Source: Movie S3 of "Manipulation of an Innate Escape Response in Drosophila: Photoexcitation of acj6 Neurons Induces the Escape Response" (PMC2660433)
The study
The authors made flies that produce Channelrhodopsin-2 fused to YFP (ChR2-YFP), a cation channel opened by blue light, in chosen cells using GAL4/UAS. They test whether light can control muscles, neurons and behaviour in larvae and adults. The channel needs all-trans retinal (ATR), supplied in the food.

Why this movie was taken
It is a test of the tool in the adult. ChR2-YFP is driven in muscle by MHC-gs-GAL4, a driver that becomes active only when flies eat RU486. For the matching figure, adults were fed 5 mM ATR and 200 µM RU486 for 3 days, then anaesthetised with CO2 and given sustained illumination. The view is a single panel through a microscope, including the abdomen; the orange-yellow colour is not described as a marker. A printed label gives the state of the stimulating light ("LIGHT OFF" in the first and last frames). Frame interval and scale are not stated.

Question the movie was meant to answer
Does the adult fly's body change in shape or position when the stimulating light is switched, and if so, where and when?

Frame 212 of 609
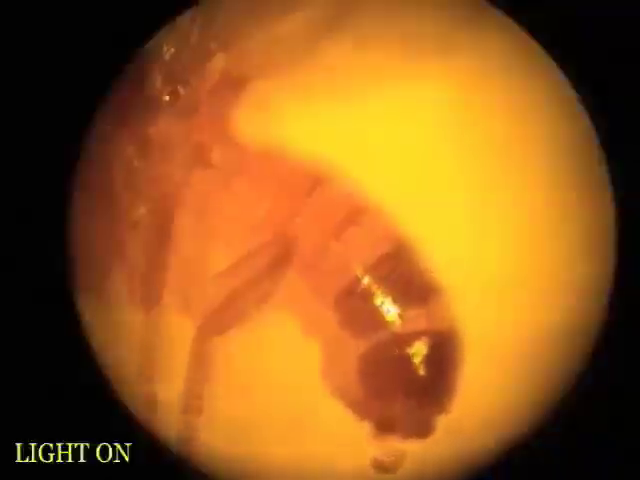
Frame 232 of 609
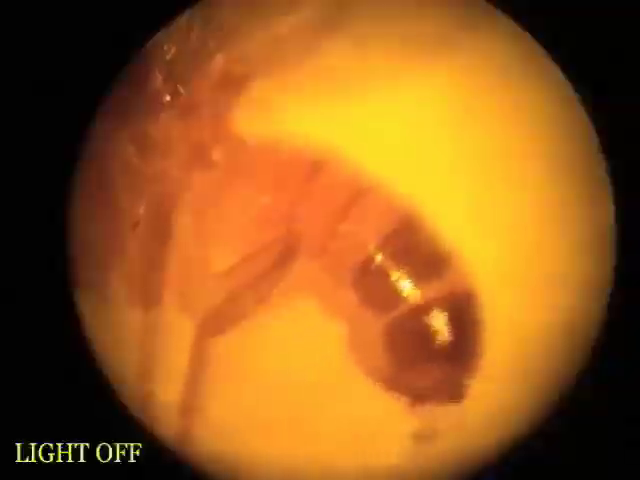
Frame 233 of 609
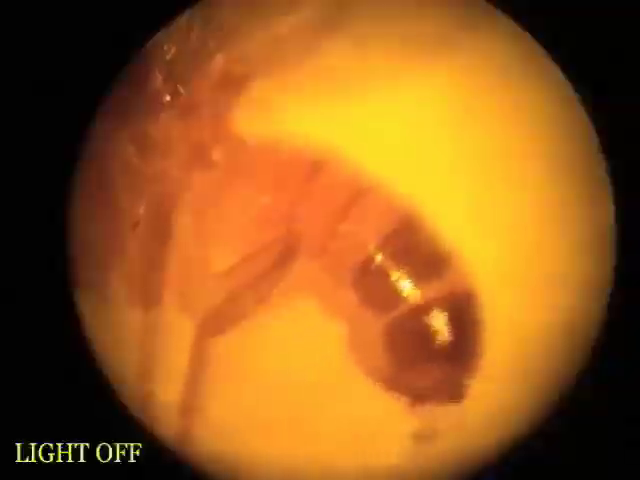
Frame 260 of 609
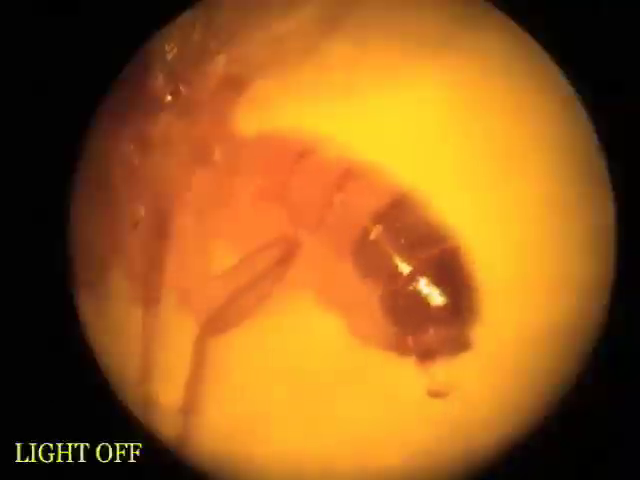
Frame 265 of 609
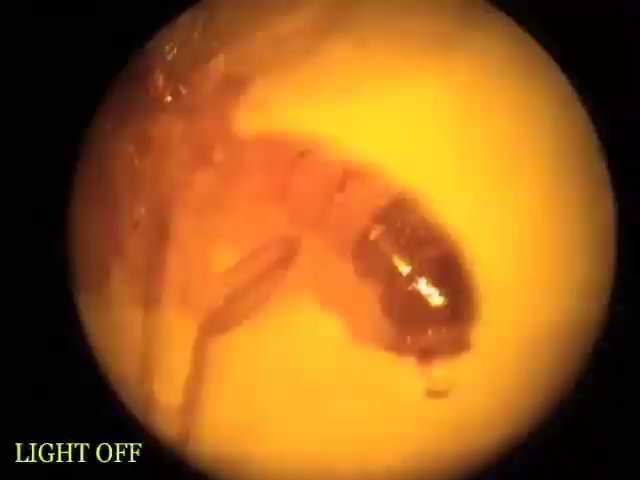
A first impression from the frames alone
Repeated responses shift from telescoping toward bending at the base, and duration alone does not explain it. Seen: the first response (202-216) opens a wide dorsal gap with a modest bend. The second (351-378) bends much more at the base. The third (500-541) bends about as far, with the smallest gap. By 485, only some 10-15 frames into the third movement, the dark plates are already carried further ventrally than at 212-216, about 35-40 frames into the first. A longer response therefore cannot by itself account for the deeper bend. Inference: earlier stretch softened the basal joints, pressure or haemolymph volume fell, ventral muscles were potentiated, or light strength changed.

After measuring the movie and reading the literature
Repeated light pulses shift where the abdomen lengthens
In one fly whose muscles were made to contract with light three times, the first response mainly opened the joint between the two dark rear plates, while the second and third lengthened and curved the front half of the abdomen more, opened that rear joint less, and relaxed less completely.

This is one fly and three responses, with no light log, no second view and no second animal. What changes is seen; why it changes is untested.

When blue light opens the channel in this fly's muscles, the abdomen lengthens and curves downward, but not in the same shape each time. Aligned on movement onset (about frames 169, 309, 465), the responses start at similar speed (5.6, 6.0, 6.3 px/frame). The first settles with the dark rear plates tilted about 80 degrees and a gap about 25 px wide between them. The second reaches 91 degrees with the gap falling from 24 to about 17 px, the third 94 degrees with about 12 px. The gap ordering held in 5 of 5 completed measurement settings. Twenty frames after onset the third response is at 88 degrees, which the first never reaches in 58 frames. So the first reader's contrast is real and duration alone does not explain it.

Two corrections. The outline nearest the thorax reaches the same slope in 3 of 3 responses; the extra steepness is mid-abdominal. And bending does not replace lengthening: the dorsal surface ahead of the dark plates reaches 196, 222 and 226 px. Lengthening has moved forward. The second response passes through the first one's shape before changing; the third goes directly to the deep shape.

Recovery is also incomplete. Resting tilt climbs 61, 63, 67 and finally 76 degrees, and peak return speed falls 7.8, 5.6, 3.1 px/frame. The front folds lie farther apart at rest before the third response, but my impression that one vanishes is only partly supported.

Some results argue against steady softening: tip descent from rest does not grow (107, 109, 97 px), and responses two and three share one front-length versus tilt curve. I infer that front overlaps, once slid open, stay partly unfolded, at about 0.4; residual muscle contraction is close behind. Unequal light is less likely given similar starting speeds but cannot be excluded: pixels carry no light signal, and the printed label leads movement by 20 frames in pulse three and outlasts it in pulse two. The gap narrows across the visible width, arguing against simple roll but not pitch.

The source reports only extension and protrusion; Fig 3A shows the first two shapes without comment. No opened movie repeats the experiment, and searches found no matching report.

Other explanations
1. Residual activation and slowed relaxation of muscle (calcium load, fatigue-like, lingering current), uneven between ventral and dorsal muscle: about 0.3 as main cause. For: rest tilt 61->63->67->76 degrees; return speed 7.8->5.6->3.1 px/frame. Against: tilt is only about 2 degrees higher before pulse 2, yet the peak is about 10 degrees higher, and half-return is the same (8 frames) after pulses 1 and 2.
2. Unequal light (power, aim, true duration): about 0.15. For: no light signal in pixels; labels disagree with movement. Against: near-equal starting speeds and a shared early course until about +24 in pulses 1 and 2, though speed may saturate.
3. Out-of-plane pitch or roll: about 0.1. For: highlight moves forward, the dorsal edge blurs, and the gap narrows across the whole visible width, as pitch could do. Against: plate edges either side of the axis hardly move and narrowing on both sides argues against simple roll. Pitch is not excluded.
4. CO2 anaesthesia wearing off, adding the fly's own drive: about 0.05. No direct test.
5. Longer contraction alone: rejected by onset alignment, although response 2 deepens only after about 26 frames.
6. Camera drift: rejected.

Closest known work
Nearest: PMC2660433 (source, opened): the same experiment; Fig 3A shows the first two postures. Left as new: the measured difference between responses, its early/late timing, the third response, and the incomplete relaxation.
PMC5702315 (passages opened): lengthwise ventral muscles are needed for folding the adult abdomen toward the thorax; nothing on repeated responses in the passages read.
PMC7751159 (passages opened): honey bee segments joined by folded membrane and muscles can extend and bend; no history dependence in the passages read.
PMC11832124 (passages opened): force not returning to baseline between contractions in lizard jaw muscle; resembles the drifting rest posture, but vertebrate and not spatial. Incomplete relaxation by itself is therefore a known kind of effect.
PMC10205004 (search abstract only): stress relaxation in passive honey bee abdominal muscle.
Searches 16-19, 24-25, 27-29 returned no report of lengthening moving between abdominal joints over repeated muscle activation; openly licensed titles and abstracts only.

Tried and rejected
Camera or fly drift: rejected. Duration alone: rejected by onset alignment. Greater bend at the very base: rejected. Reading light from background: no usable signal; local changes lie near the moving body. First gap measure was noisy, replaced by dorsal-strip profile, whose ordering held in 5 of 5 completed settings; resting arc was unreliable in the shallow strip and at the darker threshold. Local tangents at arc 110 unstable and not used. Fold fading at rest: only partly supported. Roll: unlikely; pitch not excluded. Checks and the end of 32 were script failures. Frames 1-131 are title and black; repeated frames mostly fall in still periods.

